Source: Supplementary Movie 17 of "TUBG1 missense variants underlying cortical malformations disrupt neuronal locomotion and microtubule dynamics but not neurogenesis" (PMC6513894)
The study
The authors ask how human missense variants in the γ-tubulin gene TUBG1, linked to malformations of the cortex, affect cortical development. They use in utero electroporation, patient fibroblasts and a heterozygous knock-in mouse carrying the Tyr92Cys variant (Tubg1 Y92C/+).

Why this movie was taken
It is the knock-in recording; Movie 16 is its wild-type counterpart. Neuronal precursors of Tubg1 Y92C/+ embryos were electroporated at E14.5 with GFP under the neuron-specific NeuroD promoter, so green marks electroporated cells that have become neurons; other cells are unlabelled. Brain slices (300 µm) were cut at E16.5, cultured for about a day and imaged on a confocal microscope with a 25X objective. Methods give 40 to 50 optical planes, 0.5 µm apart, every 30 min for 10 h. The file has 18 frames, fewer than that implies, so its exact time span is unsure. Single panel; no clock, scale bar or region labels are visible.

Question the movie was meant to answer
How do GFP-labelled neurons in a Tubg1 Y92C/+ slice behave over the recording, in position, movement, pausing and cell shape?

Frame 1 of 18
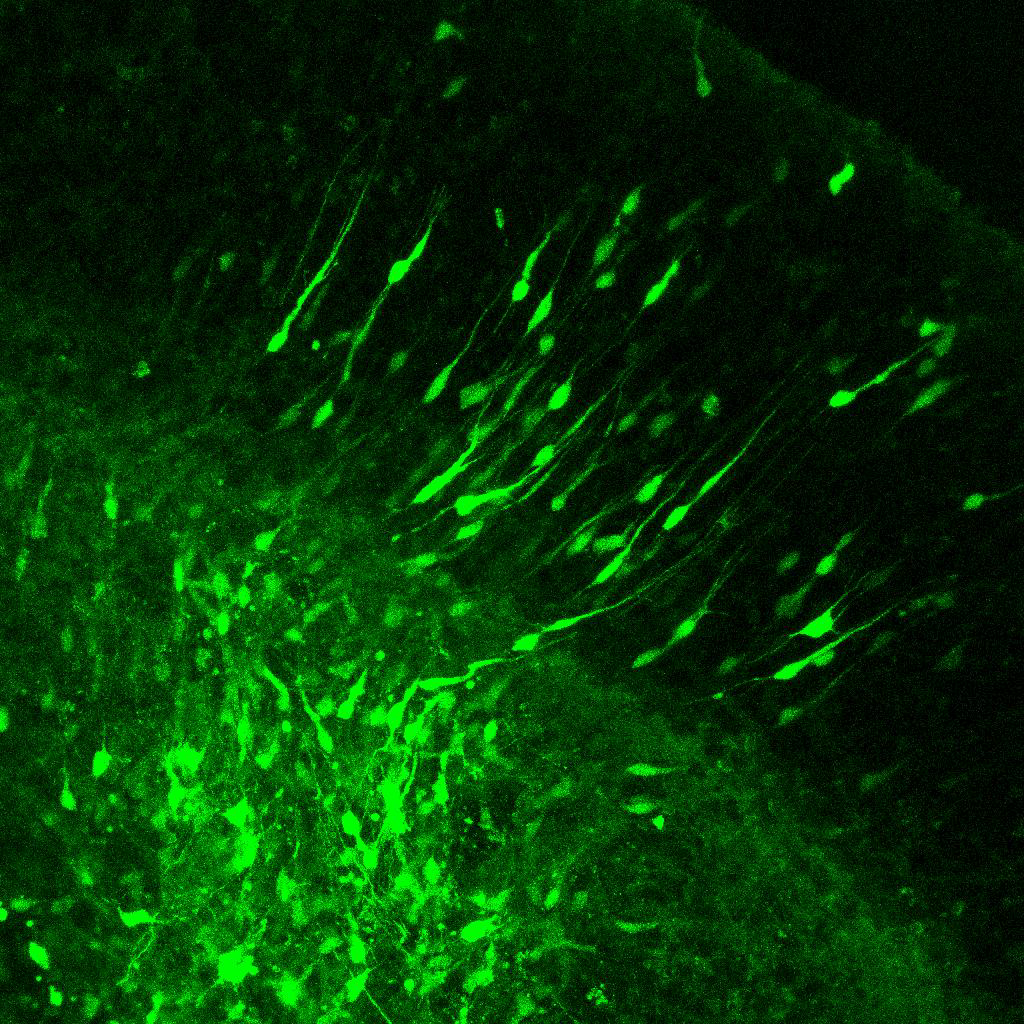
New cortical neurons are travelling here from their birthplace near the ventricle toward the pia, where they will build the cortical plate. From other work, they first pass through a multipolar stage in the subventricular and intermediate zones, then become bipolar and follow radial glial fibres. The leading process extends, the centrosome moves into it, and microtubules and motors pull the nucleus after it, so the soma advances in jumps separated by pauses. γ-Tubulin nucleates microtubules, at the centrosome and elsewhere, so the Y92C variant could disturb this cycle by altering microtubule organisation or dynamics; the recording tests whether the somata advance normally.

At the start, NeuroD-driven GFP shows neurons at several stages. Many crowd a deep territory, probably the subventricular/intermediate zone, where some somata are irregular or bear several short processes, while others are already elongated. Beyond it, in the presumed cortical plate, spindle-shaped neurons lie parallel, their long leading processes aimed at the pia, and a few somata sit close to the surface. One process bends out of the deep crowd toward the plate. So Y92C/+ neurons can polarise and enter the plate; whether they are moving, pausing or stalled cannot be read from one frame, and the deep crowd alone does not prove arrest.

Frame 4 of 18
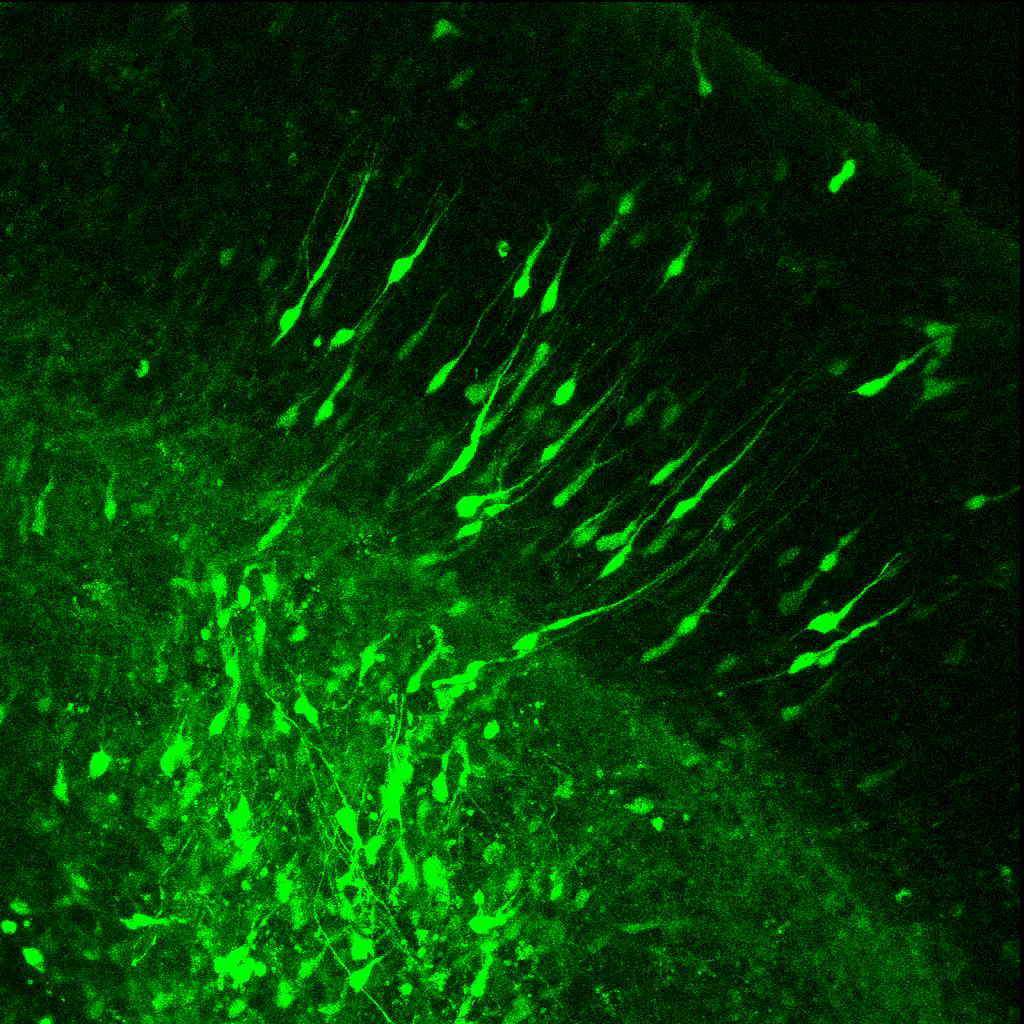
The Y92C/+ neurons are moving, though unevenly. In the plate, several somata advance pia-ward behind their leading processes, including a bright one near the plate's inner edge, one in the leftmost group and one nearing the surface. Other bipolar neurons hold position, as do the two brightest cells nearest the pia, so slice drift cannot explain the advance. In these neurons, then, the nucleus can still follow the leading process; the holders are probably pausing, though three intervals cannot separate a pause from a stall. Holding is not inactivity: a bright neuron in the rightmost group almost keeps its soma in place while several short branches give way to one longer leading process.

At the plate border on the leftmost side, one neuron lengthens its soma into the plate while its rear hardly advances, as if extension precedes nuclear pulling. In the deep zone, a soma appears to move around the bend noted earlier, although overlapping cells make its identity uncertain. A short-process neuron creeps toward the plate, and an irregular cell extends and then loses a thick process, fitting multipolar exploration. The densest clump stays put. Whether this is slower than wild type needs Movie 16.

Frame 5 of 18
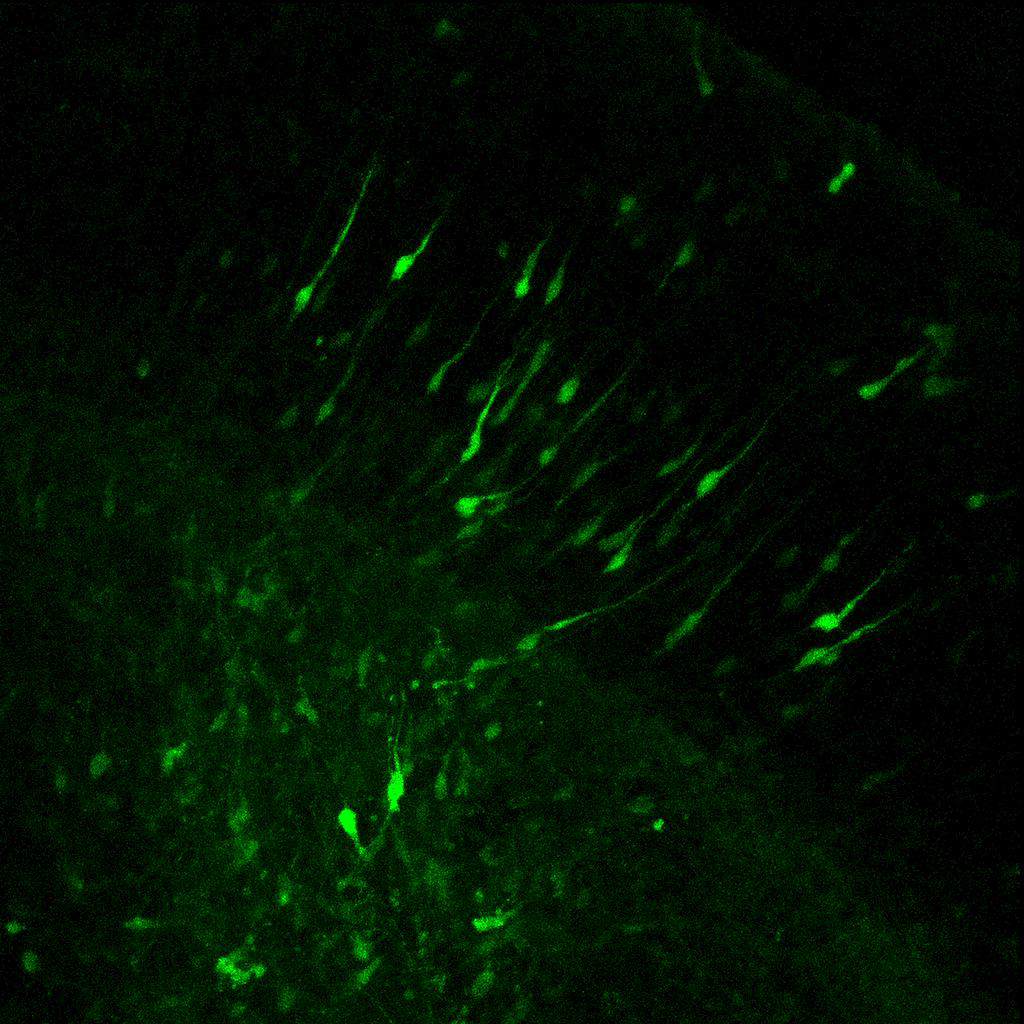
A few Y92C/+ neurons are still carrying their nuclei forward while most plate neighbours hold. The leftmost long-process neuron and a bipolar cell in the mid-plate shift their somata clearly pia-ward along their leading processes, and one higher in the plate advances less. At the border, the neuron that had been lengthening now seems to complete its step: most of its signal leaves the rear and gathers roughly one and a half soma lengths farther into the plate, with a faint remnant behind, as expected if nuclear pulling follows extension. Nearby bipolar cells stay put with leading processes intact, so they are oriented but not translocating. This asynchrony fits individually timed nuclear pulling, probably by microtubules and motors; whether pauses are abnormally long is still open.

In the deep zone, most cells are now too faint to follow. Because plate and deep zone both drop to about a third of their signal within one interval, this probably reflects acquisition, not GFP loss or cell departure. The lower signal resolves part of the "densest clump" as a bright soma with at least two slender pia-ward processes. Beside it, a rounded soma has barely moved; its thick process runs away from the plate and meets a fainter band descending from that neighbour's side. These shapes suggest incompletely resolved polarity, but do not prove a mutant defect.

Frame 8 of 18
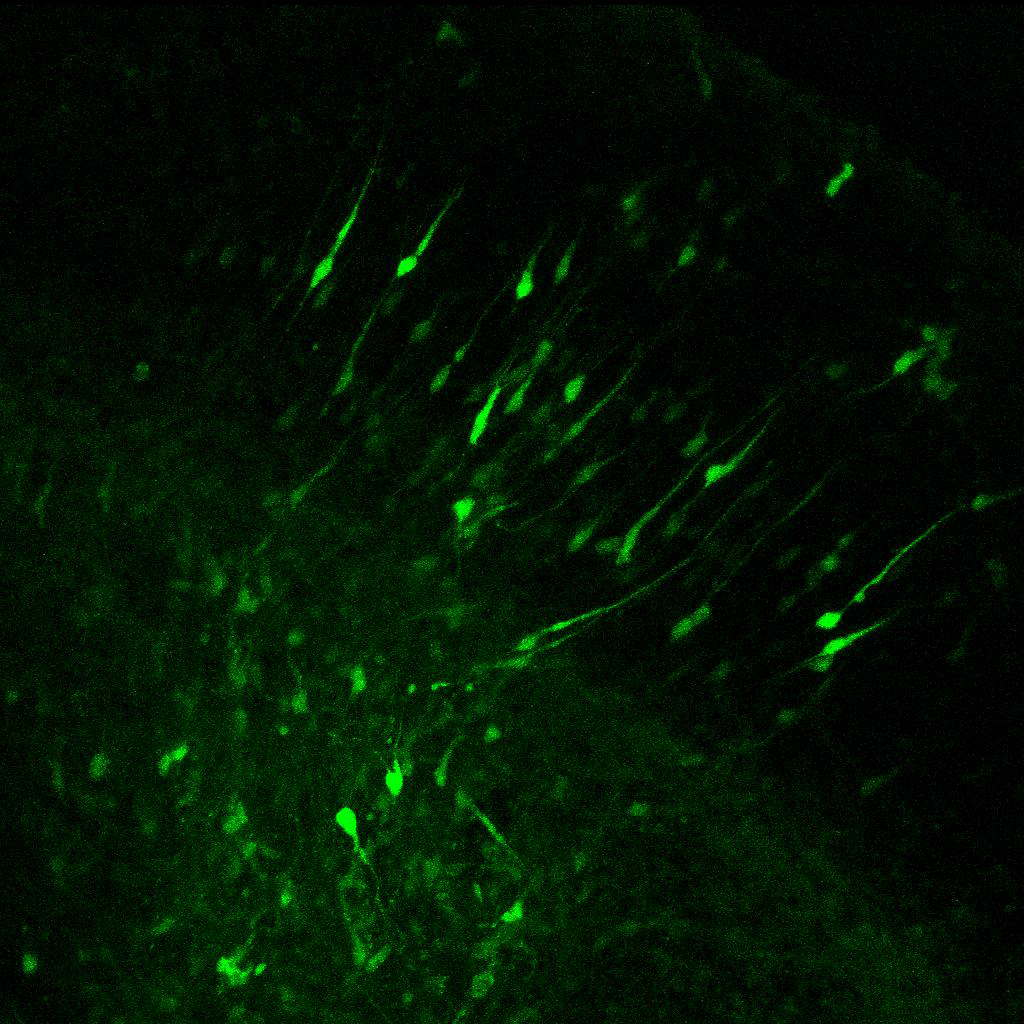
The plate neurons are now running both halves of the migration cycle visibly out of phase. In the leftmost long-process neuron, the soma moves pia-ward while the leading tip hardly advances, so the leading process shortens and a thin trailing process remains: the nucleus is being drawn into a process already laid down. A neuron nearing the outer cluster also advances substantially, trailing a process, and a bipolar neuron below the leftmost group that had held since the start begins to move. Two others instead extend their leading processes while their somata almost hold, so at least some holders are growing rather than inert. Beside the bend at the border, one soma holds; the cell behind it leaves the bend and stretches alongside, supporting entry into the plate.

Deep neurons remain less directed. The rounded soma stays put as its process lengthens away from the plate. Its neighbour's pia-ward processes become less visible, by retraction or focus shift, with little net soma movement. Another deep cell's thin process pointing obliquely away from the plate thickens over successive frames, and by now its cell body appears to be stretching into it. Multipolar cells elsewhere move up, down or sideways (PMC4231986), so none of this establishes a mutant defect.

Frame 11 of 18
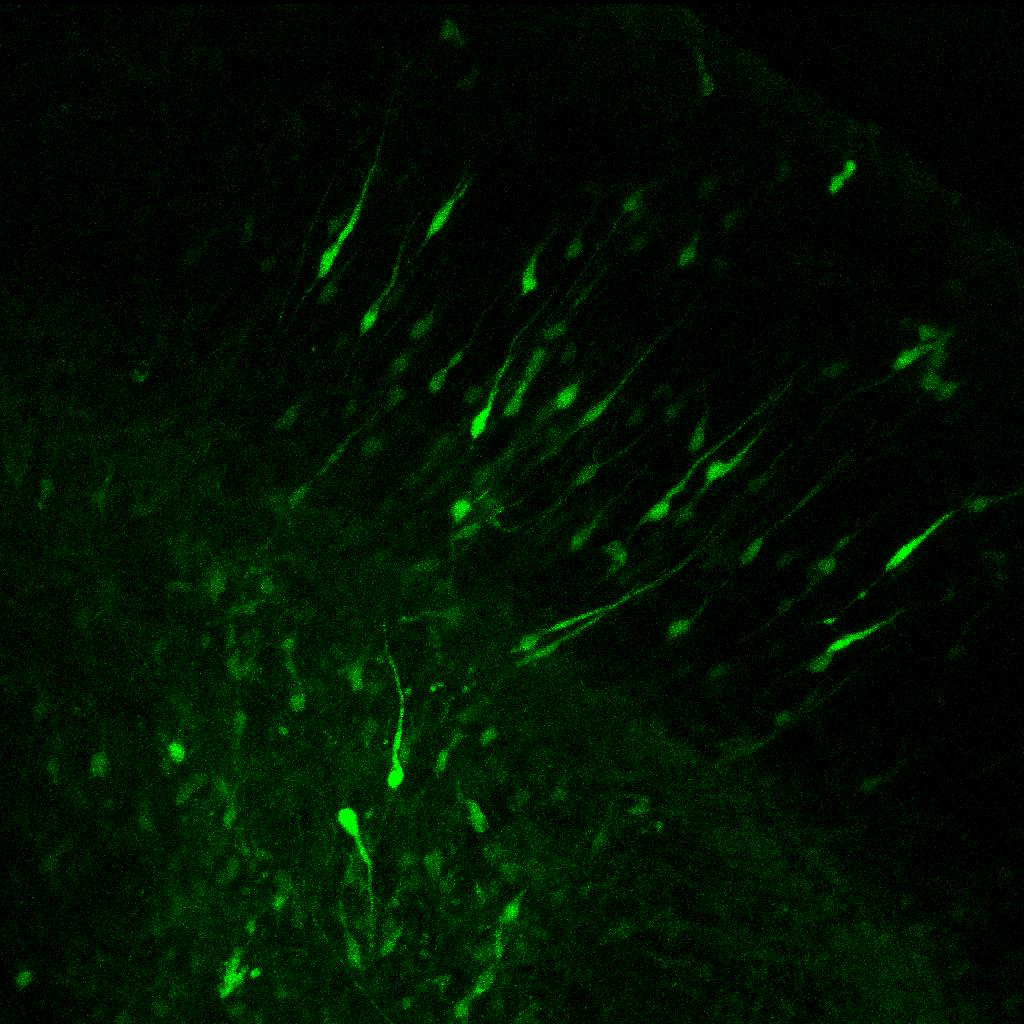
The Y92C/+ plate neurons now show saltatory nucleokinesis clearly. One neuron's leading process carried a small swelling just ahead of its soma; the soma jumps to about that point, barely moves, then jumps again, leaving a thin trailing process. In other work, the centrosome enters such swellings before the soma follows (PMC7490296), but it is unlabelled here. A second soma jumps once, then holds, and a third separates from an overlapping neighbour that stays put. Two bipolar cells nearer the pia advance over several intervals; one of them had held for the first several frames, so its standstill was a pause. The leftmost neuron slows to a creep. A mid-plate soma stays as its leading process becomes longer and thinner. At the border, the cell that left the bend advances about one more body length beside its stationary partner, then holds.

In the deep zone, the rounded soma's neighbour now bears one long pia-ward process, lengthening over successive frames. This suggests a multipolar-to-bipolar switch, though its soma has not followed. The cell with the oblique process moves the other way: its soma settles about a body length farther from the plate, the process shortens and a thin thread trails behind. So nuclei here can be carried away from the pia as well as toward it. The rounded soma remains, its process still directed away from the plate.

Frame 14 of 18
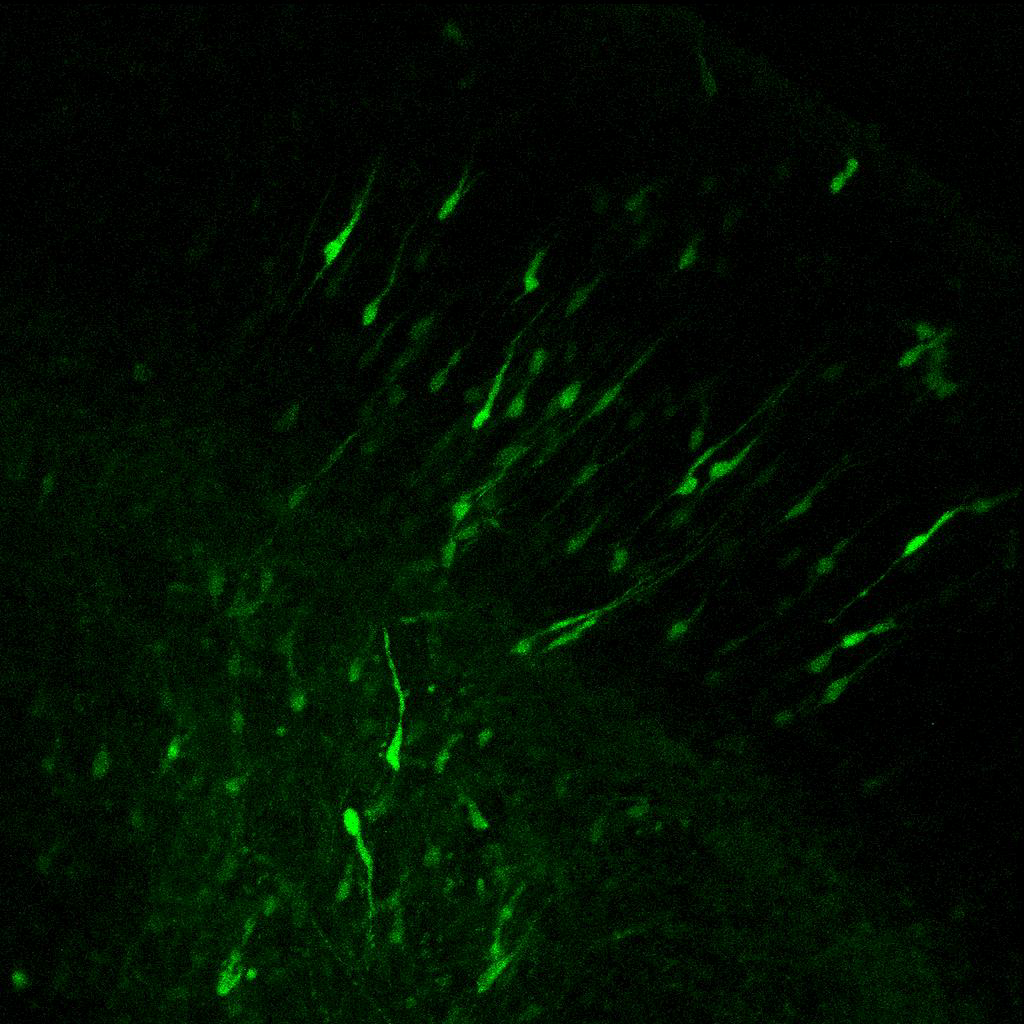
Nuclear pulling is now reaching Y92C/+ neurons that had been holding. At the plate border, one of the pair draws its rear forward and overtakes its partner, which stays put, so its own brief standstill was a pause. Deeper, the rounded soma's neighbour tapers into its long pia-ward process and advances by less than a body length while the tip holds. This strengthens the multipolar-to-bipolar reading: the soma is beginning to follow, probably as microtubule-linked forces engage the nucleus. The rounded soma still does not move.

At another point on the border, below a bright neuron that has held since the start, a thin process is seen first and then a soma appears within its course, probably a neuron arriving from the deep zone, although rising into focus could look the same. In the plate, one neuron jumps beside a stationary neighbour, then nearly holds with a thin trailing process. Another advances through all three intervals, fastest in the middle, so its jumps may be too closely spaced to resolve. Near the plate's inner edge, a soma appears to arrive, pause and jump past a resting neighbour, although their overlap makes its identity uncertain. The leftmost neuron keeps creeping. Many others hold, so movement remains cell-by-cell; whether pauses are prolonged still needs Movie 16.

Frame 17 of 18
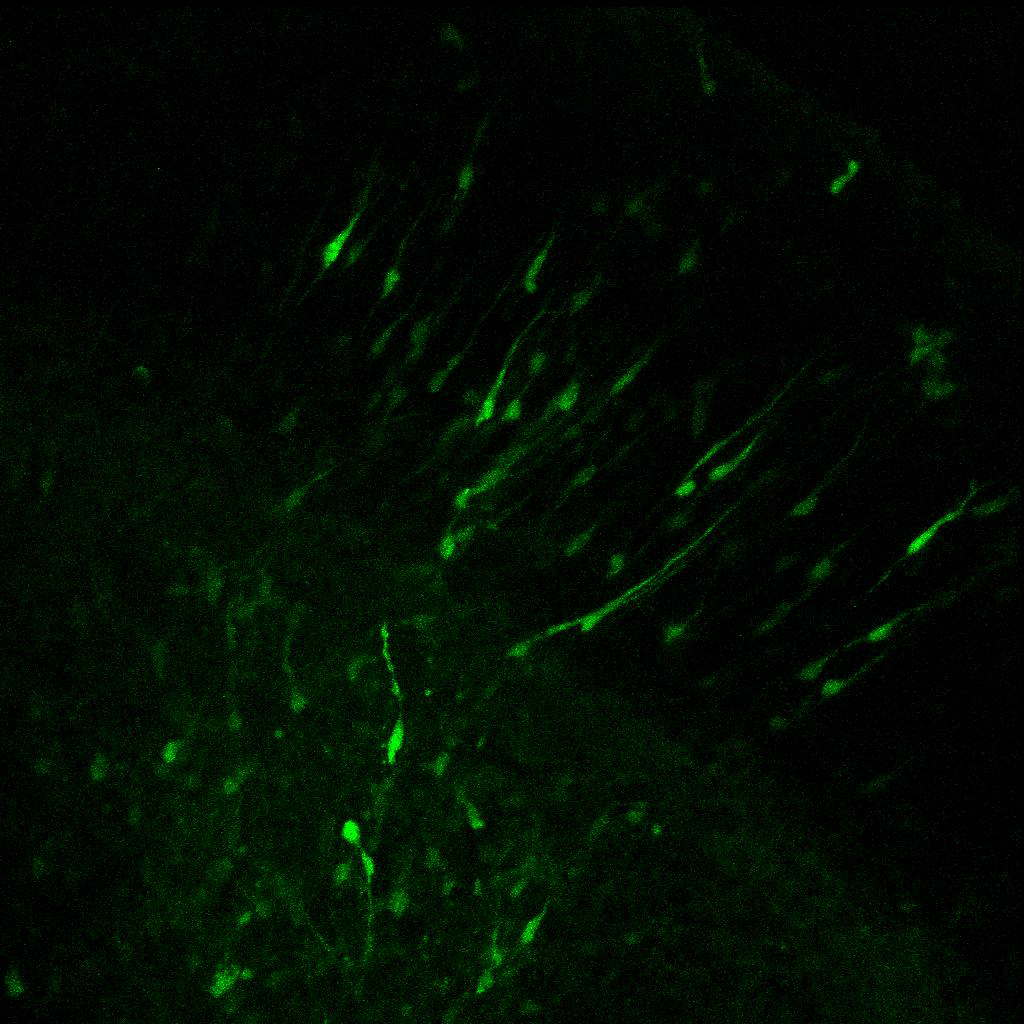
Directed nuclear movement is now visible deeper in the Y92C/+ slice as well. Near the bottom of the deep zone, a soma stretches along an oblique process, draws out of an overlapping cluster and advances, leaving a bright cell behind; directed migration is therefore not confined to the plate.

The rounded soma's neighbour becomes a clearer spindle, but gains little ground while its leading tip holds. A small swelling now stands ahead of its soma beyond a thin neck, possibly the dilation that precedes a jump, though beading is not excluded. The rounded soma, fixed until now, draws in its rear and creeps about a quarter of its length away from the plate, toward a swelling that stands out in its process beyond a thinning neck. This resembles the start of nuclear pulling aimed the wrong way for radial migration, though simple rounding up could explain so small a shift.

At the border, the overtaking neuron's soma rounds up farther along, then pauses; its partner still holds. The bright neuron that has held near the plate's inner edge thickens a single pia-ward process and creeps after it. Two outer-plate neurons and one in the rightmost group advance, while bright neighbours hold. Nuclear pulling thus remains intermittent, not abolished.

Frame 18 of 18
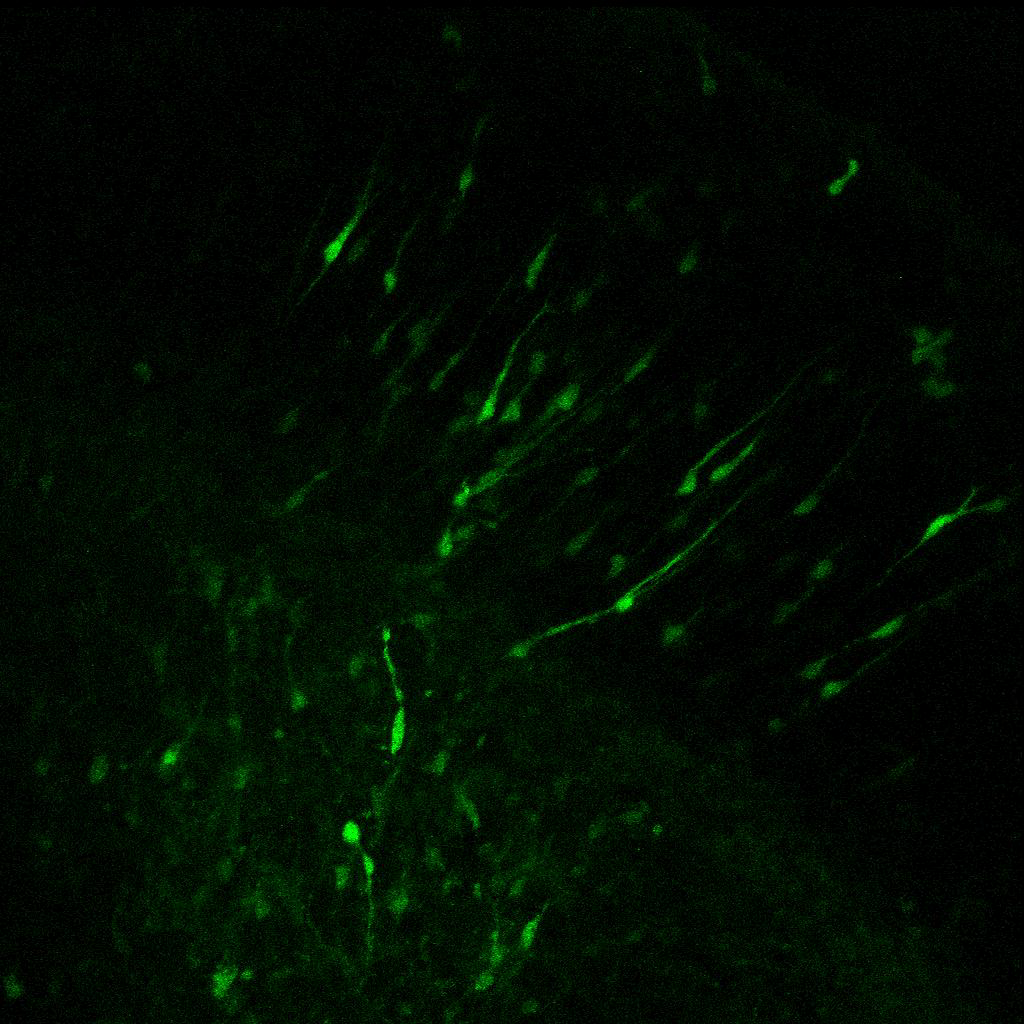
Nuclear pulling is still switching on cell by cell as the recording ends. At the plate border, the overtaking neuron ends its pause with one of its clearest jumps: its compact soma advances about a body length or more along its leading process, leaving a thin link toward its stationary partner. The bright neuron in the rightmost group advances while its leading tip nearly holds, so its nucleus again moves into process already laid down. One mid-plate soma also advances, but most neighbours, including the leftmost neuron, hold.

Deeper, the newly bipolar neuron slims and creeps forward, but the swelling ahead of it has not yet been followed by a jump. The rounded soma remains stationary, with its process and swelling still directed away from the plate.

Y92C/+ neurons can therefore polarise and translocate, probably with microtubule-based force. Whether they pause longer or advance more slowly than wild type requires measured tracks from both recordings.

